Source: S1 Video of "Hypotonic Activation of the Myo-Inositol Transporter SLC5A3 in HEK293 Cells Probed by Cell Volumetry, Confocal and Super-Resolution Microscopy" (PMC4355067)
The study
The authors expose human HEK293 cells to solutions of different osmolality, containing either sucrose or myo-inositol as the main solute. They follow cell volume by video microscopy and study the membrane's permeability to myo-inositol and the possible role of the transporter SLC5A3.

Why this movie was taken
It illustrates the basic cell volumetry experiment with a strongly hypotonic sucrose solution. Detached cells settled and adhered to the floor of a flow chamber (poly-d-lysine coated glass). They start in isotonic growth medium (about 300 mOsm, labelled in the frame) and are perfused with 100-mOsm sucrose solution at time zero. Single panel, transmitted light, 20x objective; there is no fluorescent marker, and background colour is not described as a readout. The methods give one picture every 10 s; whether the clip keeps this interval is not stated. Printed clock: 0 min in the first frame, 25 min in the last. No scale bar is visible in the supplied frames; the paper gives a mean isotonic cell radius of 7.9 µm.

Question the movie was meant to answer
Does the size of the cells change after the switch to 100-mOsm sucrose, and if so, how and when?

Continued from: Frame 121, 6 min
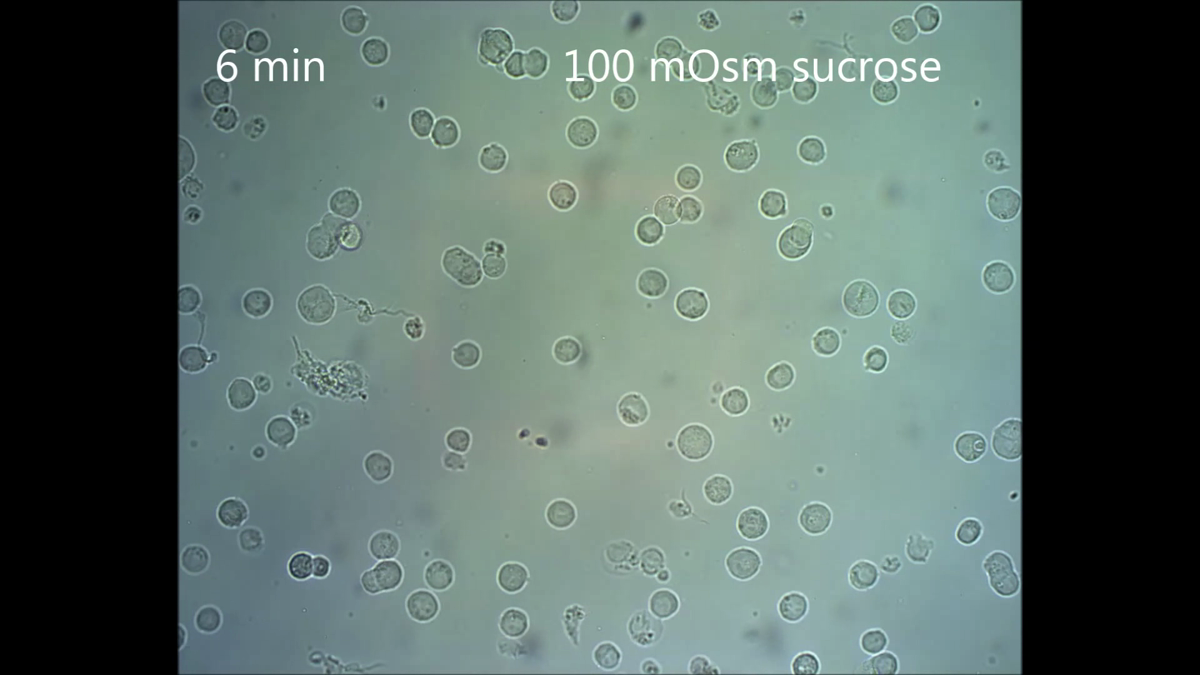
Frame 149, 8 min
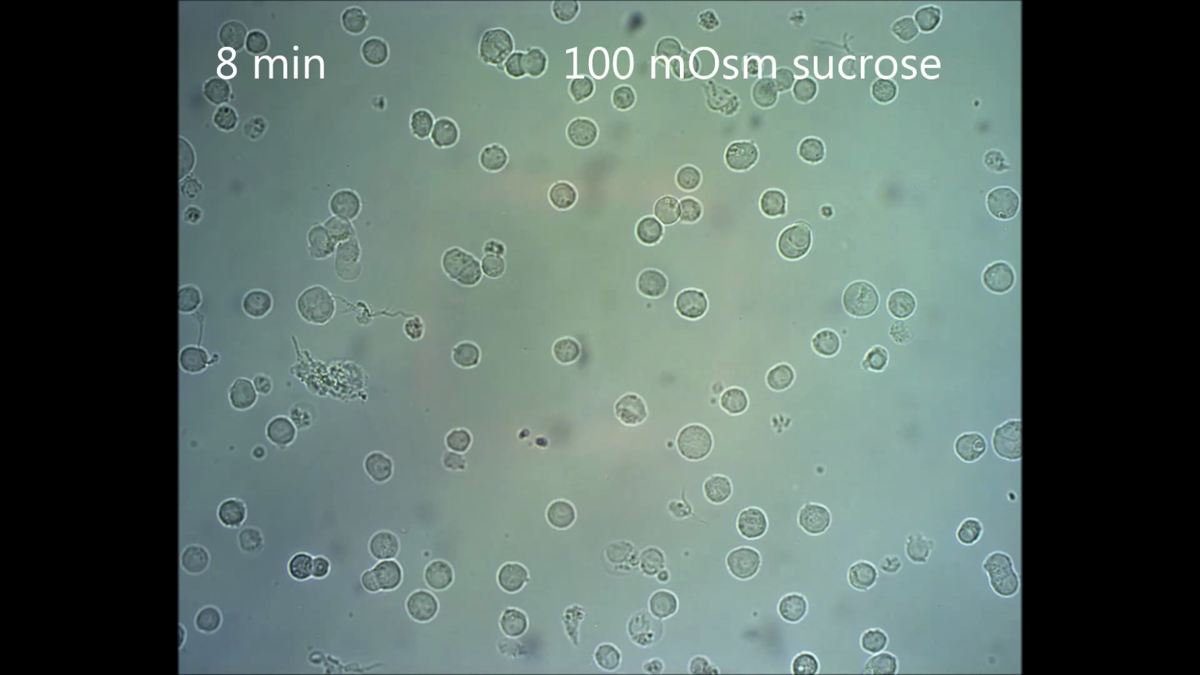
The intact HEK293 cells keep losing volume in unchanged 100-mOsm solution: the median radius falls from about 19% to 16% above isotonic, and volume from about 1.67 to 1.57 times. Roughly three quarters of the cells shrink measurably, which makes this a population response. Regulatory volume decrease explains it best, probably through loss of KCl and small organic osmolytes with water following. Several smooth outlines have become angular, and more cells carry points or knobs, as expected if spare membrane refolds while volume falls; cortical contraction could also roughen the surface.

The compact bright body slides off its cell pair while still tethered, then abruptly loses its bright, round form and becomes a pale, elongated sac. It probably drops to the floor and into focus, which can account for the lost brightness, while flow stretches a weakened envelope; a leak that diluted its contents is also possible. The neighbouring pair becomes more angular, perhaps partly through pull on the tether. The presumed metaphase plate becomes shorter and less regular but shows no separation.

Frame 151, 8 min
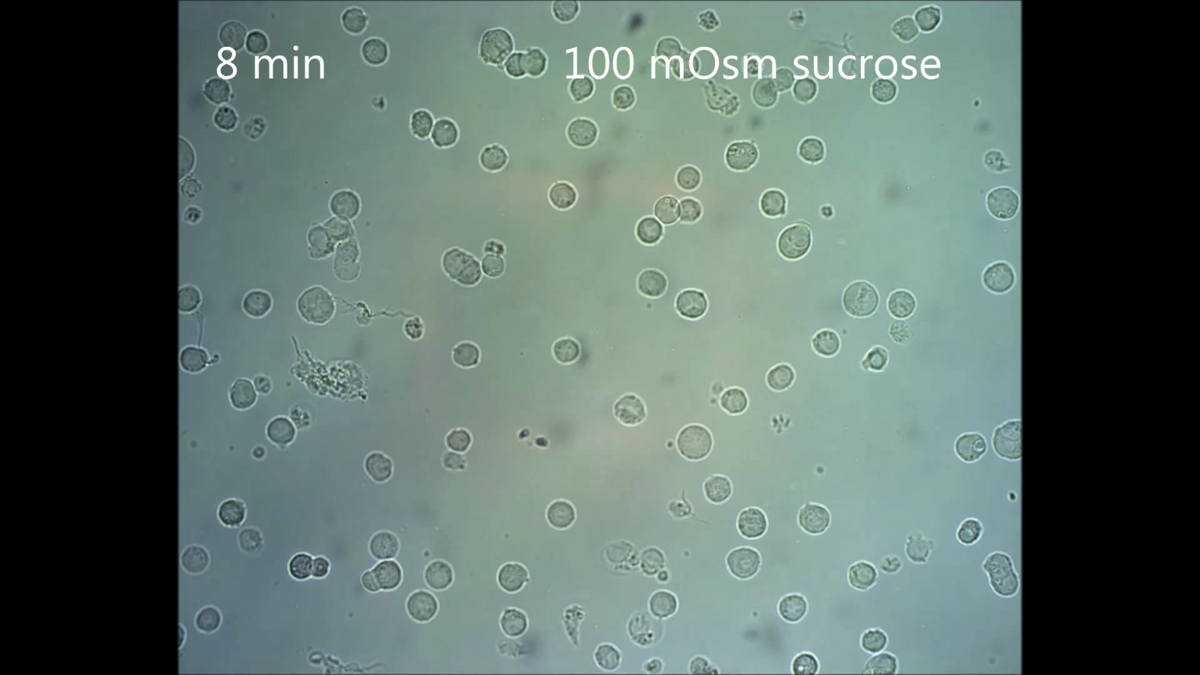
The intact HEK293 cells change too little to see over this short interval: their radius stays about 16% above isotonic, and the angular outlines, knobs and points all persist. That is what a slow regulatory volume decrease should look like between neighbouring pictures, because in many mammalian cells solute loss through channels and transporters, rather than water permeability, sets a pace of minutes. In HEK cells, too, volume recovery lags well behind opening of the anion channels (PMC7736618). This view alone adds nothing to the case.

The pale, elongated sac beside the cell cluster stays in place and does not regain its bright, compact form, so the change is not a momentary flicker of focus. The central material in the large round cell is unchanged, but it looks irregular rather than a clean bar, so my metaphase reading should be held more loosely.

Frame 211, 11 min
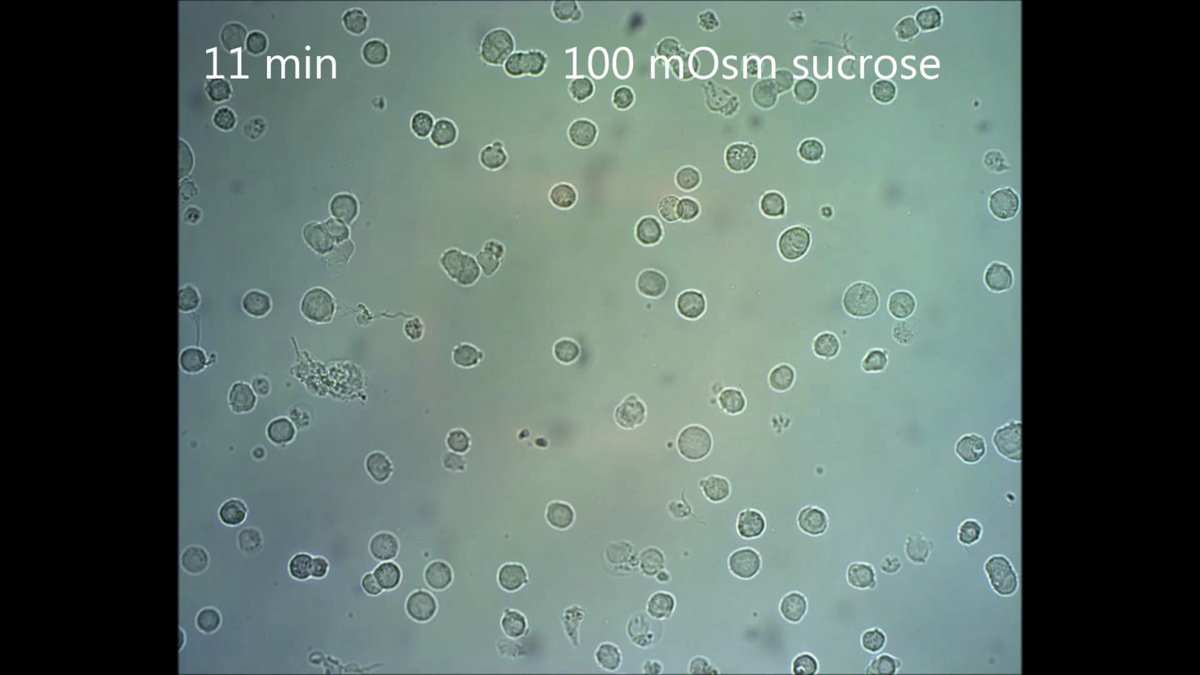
The intact HEK293 cells lose much of their swelling in this interval of about 3 min: the median radius falls from 16% to 11% above isotonic and volume from about 1.57 to 1.37 times. Nearly 90% of cells shrink measurably in unchanged 100-mOsm solution, and interiors darken as contents concentrate. This is clear regulatory volume decrease, probably through KCl and organic osmolyte loss with water following. By now the typical cell has lost about half of the volume it gained, though the largest round cells lag behind. Outlines are rougher and more angular than at any time so far.

Two cells push out rounded knobs gradually over the interval. These could be refolding membrane, but small pressure-driven blebs are also plausible. The presumed metaphase plate has faded to an irregular patch in a cell that stays round, and another cell with a central band becomes lobed, so the metaphase reading loses support.

The pale sac changes in steps: it turns ragged, becomes a smooth, rounded body drawn against its cluster, then fades to a ragged remnant. Lifting in and out of focus as it folds or rolls could produce this, and so could resealing and reswelling.

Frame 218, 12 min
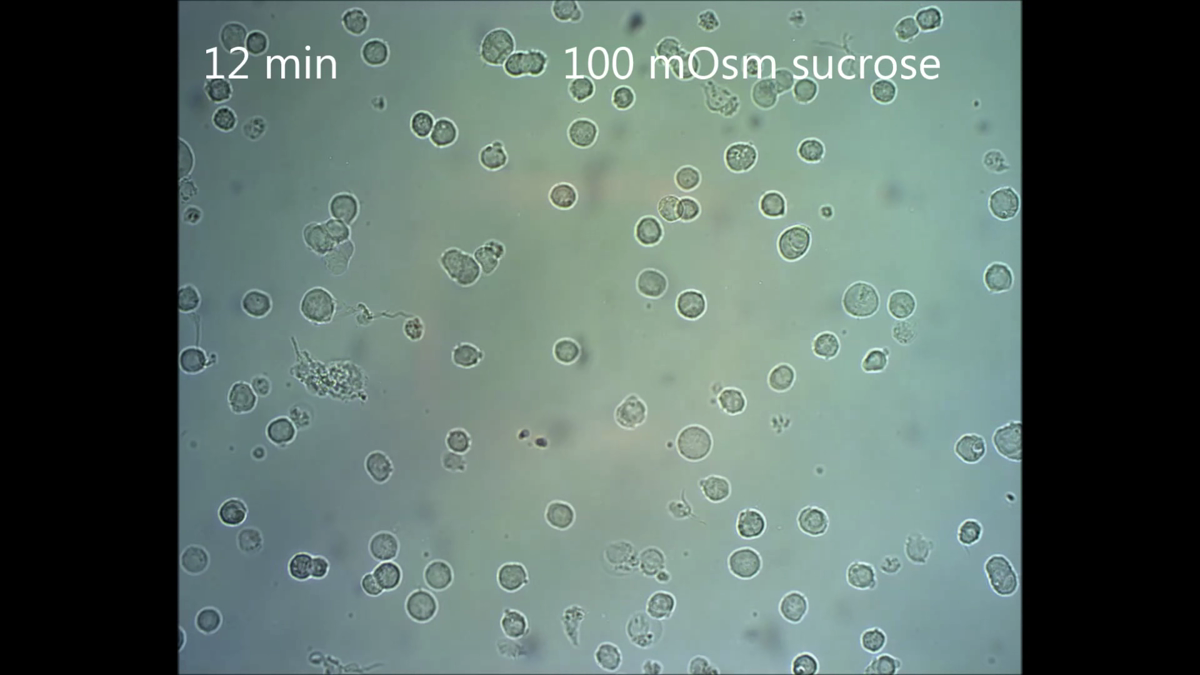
The intact HEK293 cells lose too little volume to see over this short interval: the median radius falls by well under 1% and remains about 11% above isotonic. That matches the slow pace of the minutes before, so regulatory volume decrease is probably continuing. None of the narrowed cells swells back, which fits a lasting loss of solute better than a brief fluctuation.

The surface knobs also stay where they were, without growing or retracting. In many cells, active blebs expand and are pulled back by actomyosin within a minute or two. Persistence therefore leans slightly toward refolded membrane or stalled blebs, although the interval may be too short to decide. Large, smooth, round cells still sit among small, angular ones, so the uneven response remains.

The ragged sac beside its cluster neither reinflates nor disperses further, consistent with a membrane that no longer holds an osmotic gradient.

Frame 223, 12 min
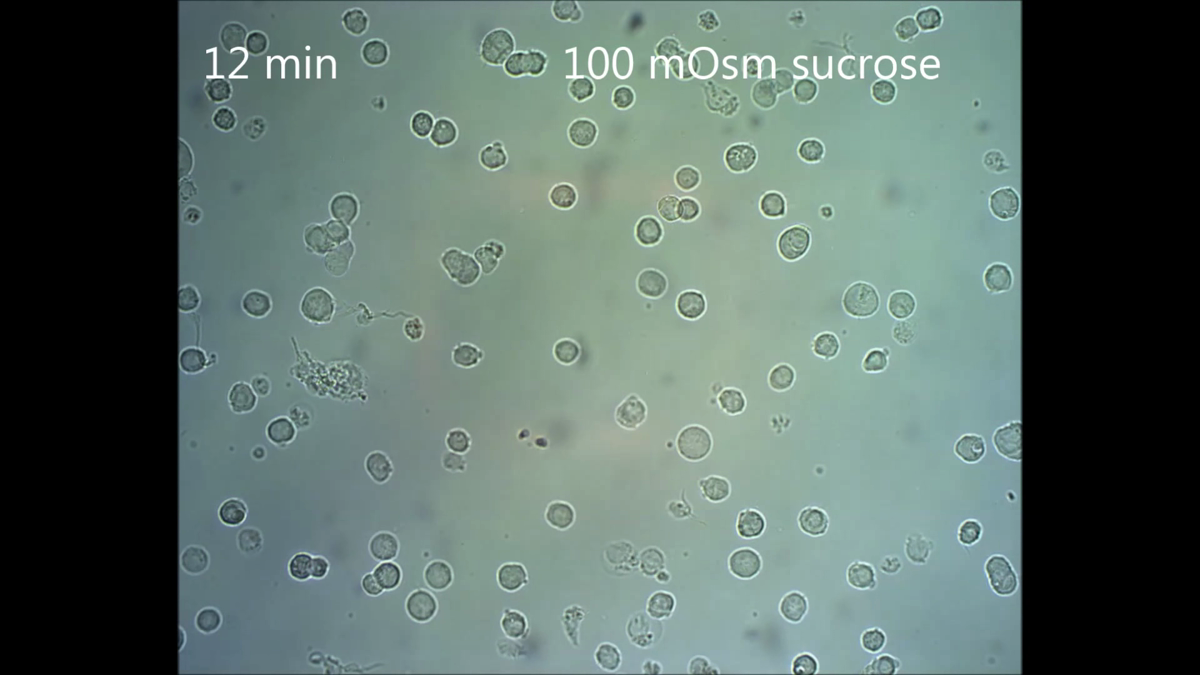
The intact HEK293 cells change too little to see over this short interval. The median radius falls by about 0.3%, to roughly 10% above isotonic, and the existing knobs and points neither grow nor retract. This fits slow solute loss continuing at the pace of the previous minutes, although one short view cannot show it. The persistent difference between neighbours under the same perfusion probably reflects cell-to-cell variation in membrane reserve or solute-loss capacity, rather than uneven arrival of sucrose, because the cells all began to swell together.

The damaged bodies are also quiet: the grainy remnants stay attached without dispersing further, as expected if they no longer hold an osmotic gradient. The pale sac beside its cluster still has a faint, fairly continuous outline, so my earlier suggestion that its membrane no longer holds a gradient was too firm; it could be a collapsed envelope that is still partly sealed.

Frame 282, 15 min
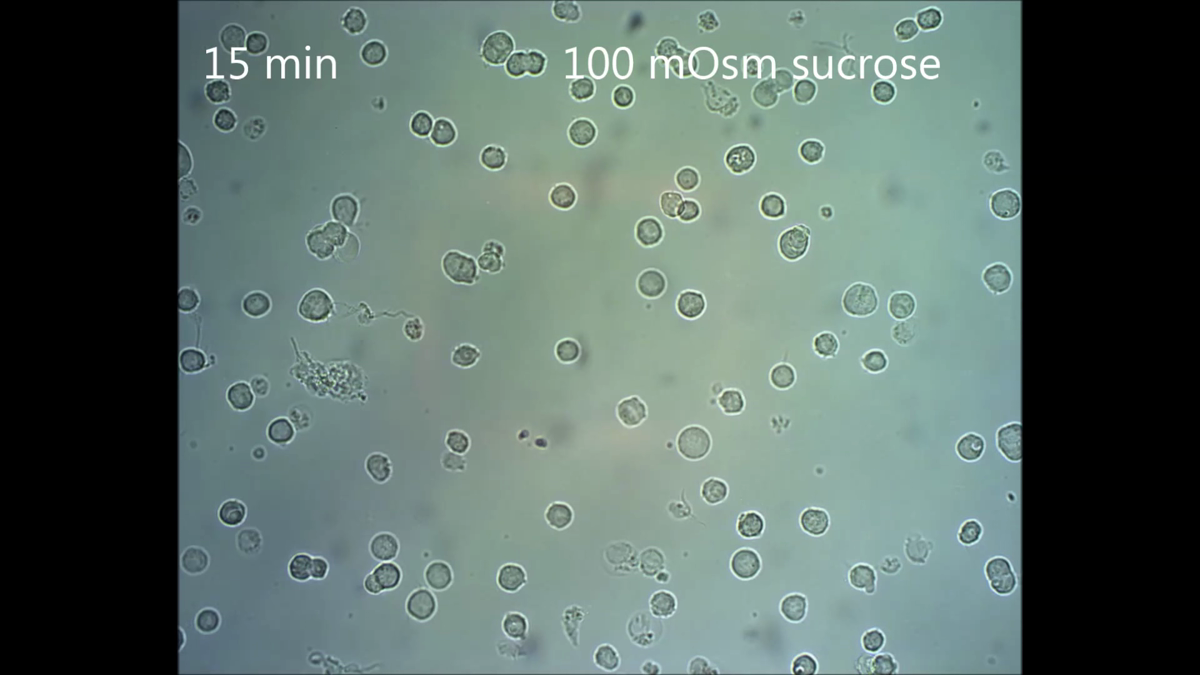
The HEK293 cells go on losing volume in 100-mOsm sucrose: the median radius falls from about 10% to 6% above isotonic and volume from about 1.33 to 1.20 times, with more than 80% of cells shrinking measurably and interiors darkening. Regulatory volume decrease is therefore well advanced, probably through KCl and organic osmolyte loss.

The surface is clearly active. At least two cells lose the rounded knobs they carried at 12 min and become smoother, while another, low in the field, enlarges a small one. Turnover over minutes corrects my leaning toward refolded membrane or stalled blebs: some knobs are probably slow blebs that fill where membrane leaves the cortex and retract as actomyosin rebuilds there.

The pale sac progressively loses its grainy contents, leaving a smooth, nearly transparent envelope, while its neighbours become more lobed. Its membrane has probably become leaky to macromolecules without tearing apart. The damaged body beside the large oval cell instead compacts into several rounded lobes, perhaps as its envelope collapses around the remaining contents.

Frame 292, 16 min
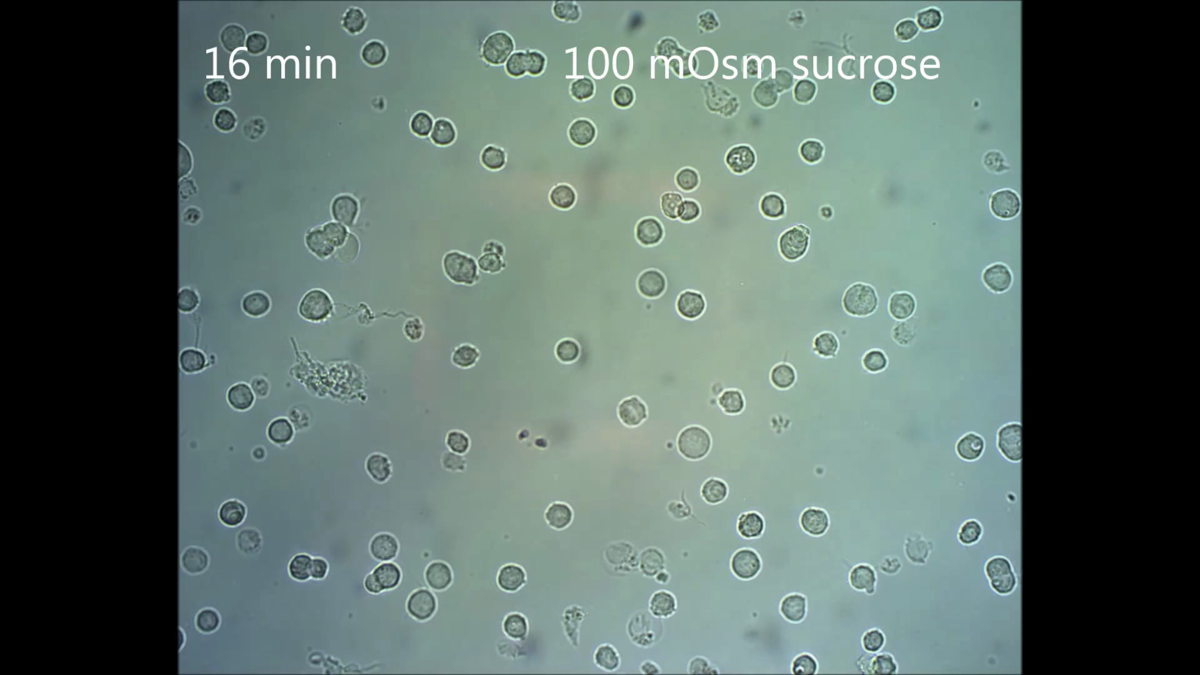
The intact HEK293 cells shrink only slightly over this short interval, by about half a percent in radius, and the knob on the cell low in the field neither grows nor retracts. After about 16 min they hold about 1.18 times their isotonic volume in a solution a third as concentrated, so most of the water gained at the peak has gone again. Net water flow is small, which fits solute loss that is slowing as the cells near their starting size.

The pale sac beside its cluster gradually becomes slightly narrower and its interior more evenly grey, while its outline stays smooth and closed. Its membrane is probably still a continuous envelope, settling or folding under flow, though a slight focus change could add contrast. My inference that it leaks macromolecules should therefore be held loosely, because the loss of grain could also reflect contents dispersing inside it.

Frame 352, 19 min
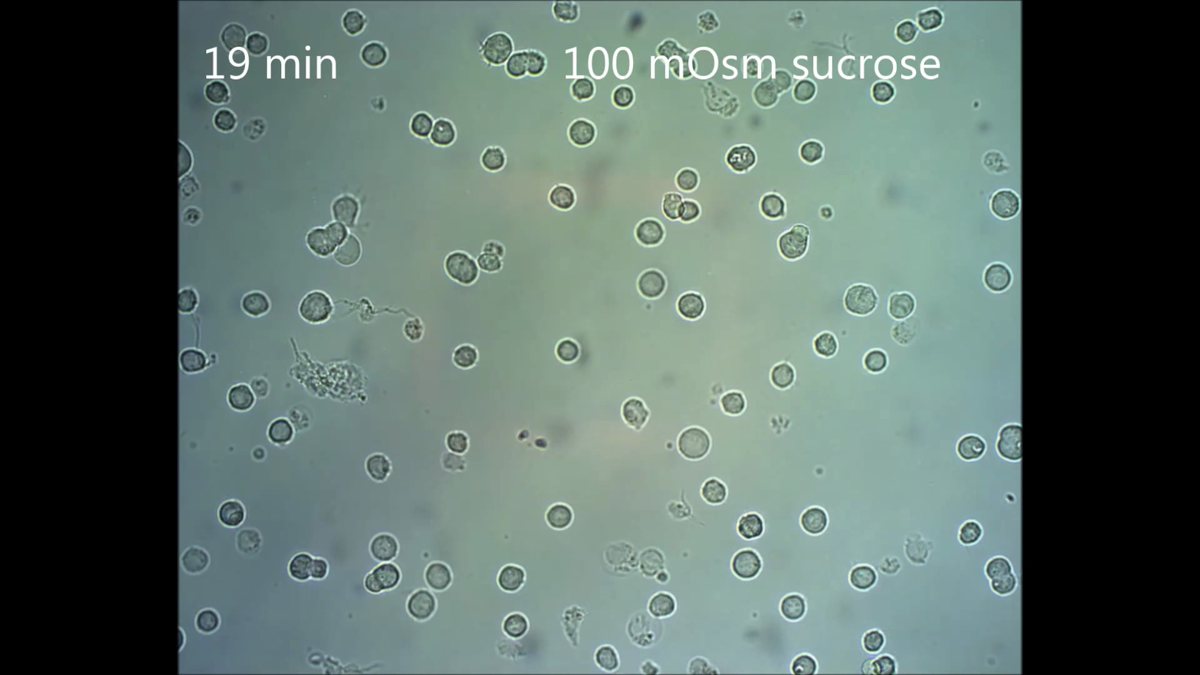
The HEK293 cells smooth their surfaces while they are still slowly shrinking, so cortical remodelling, not renewed water uptake, explains the rounder outlines. The median radius falls from about 6% to 4% above isotonic and volume from about 1.18 to 1.11 times, with about two thirds of cells narrowing measurably. Several formerly knobbly or angular cells become rounder, including the cell low in the field, which loses its knob. Actomyosin is probably rebuilding beneath blebs and pulling them in. Roughness is therefore a weaker marker of water loss than I implied earlier, since volume now falls while surfaces smooth.

The response is uneven: one central cell, late to recover, grows narrower with a point, the cap on the large oval cell becomes more prominent, and one two-lobed pair is more deeply cleft, which could be shape change, rolling or division.

The pale sac gradually becomes rounder and greyer with a firmer outline. Its envelope is probably sealed enough to refill, so the damage looks at least partly reversible, though rolling or focus could contribute.

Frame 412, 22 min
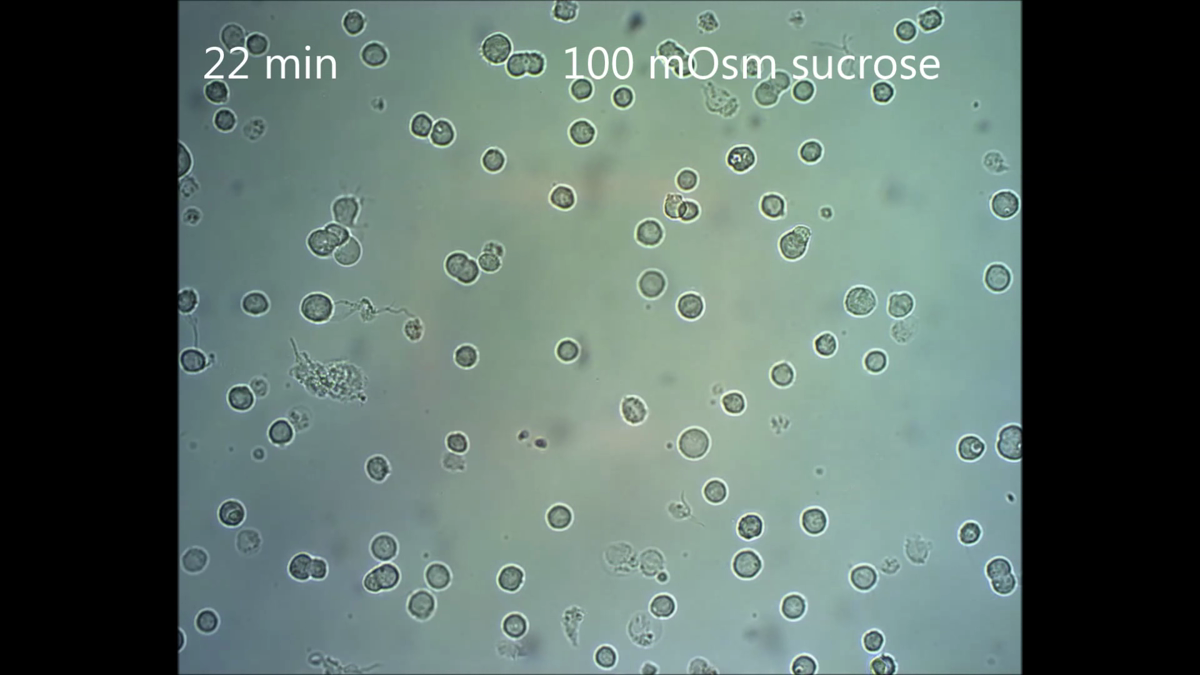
The intact HEK293 cells end their shrinkage gradually: by 22 min the median radius is only about 2–3% above isotonic, near 1.08 times the starting volume, and about half of the cells have narrowed measurably since 19 min. The slowing fits solute content coming close to balance with the dilute solution. Several formerly knobbly cells become rounder without widening, which again points to cortical remodelling rather than water uptake.

Shape still changes in individual cells. The central cell draws in its point and becomes oval, while the cap on the large oval cell stands out further, perhaps as a bleb or an attached damaged body. One oval beside a small grainy pair gradually deepens its waist into two lobes. This could be late division, but two adhering cells rounding apart or rolling would look similar.

The pale sac stays round and smooth without further swelling, so its envelope probably remains sealed. The small cell beside it becomes compressed into a crescent against its neighbour, perhaps through adhesion or partial overlap.

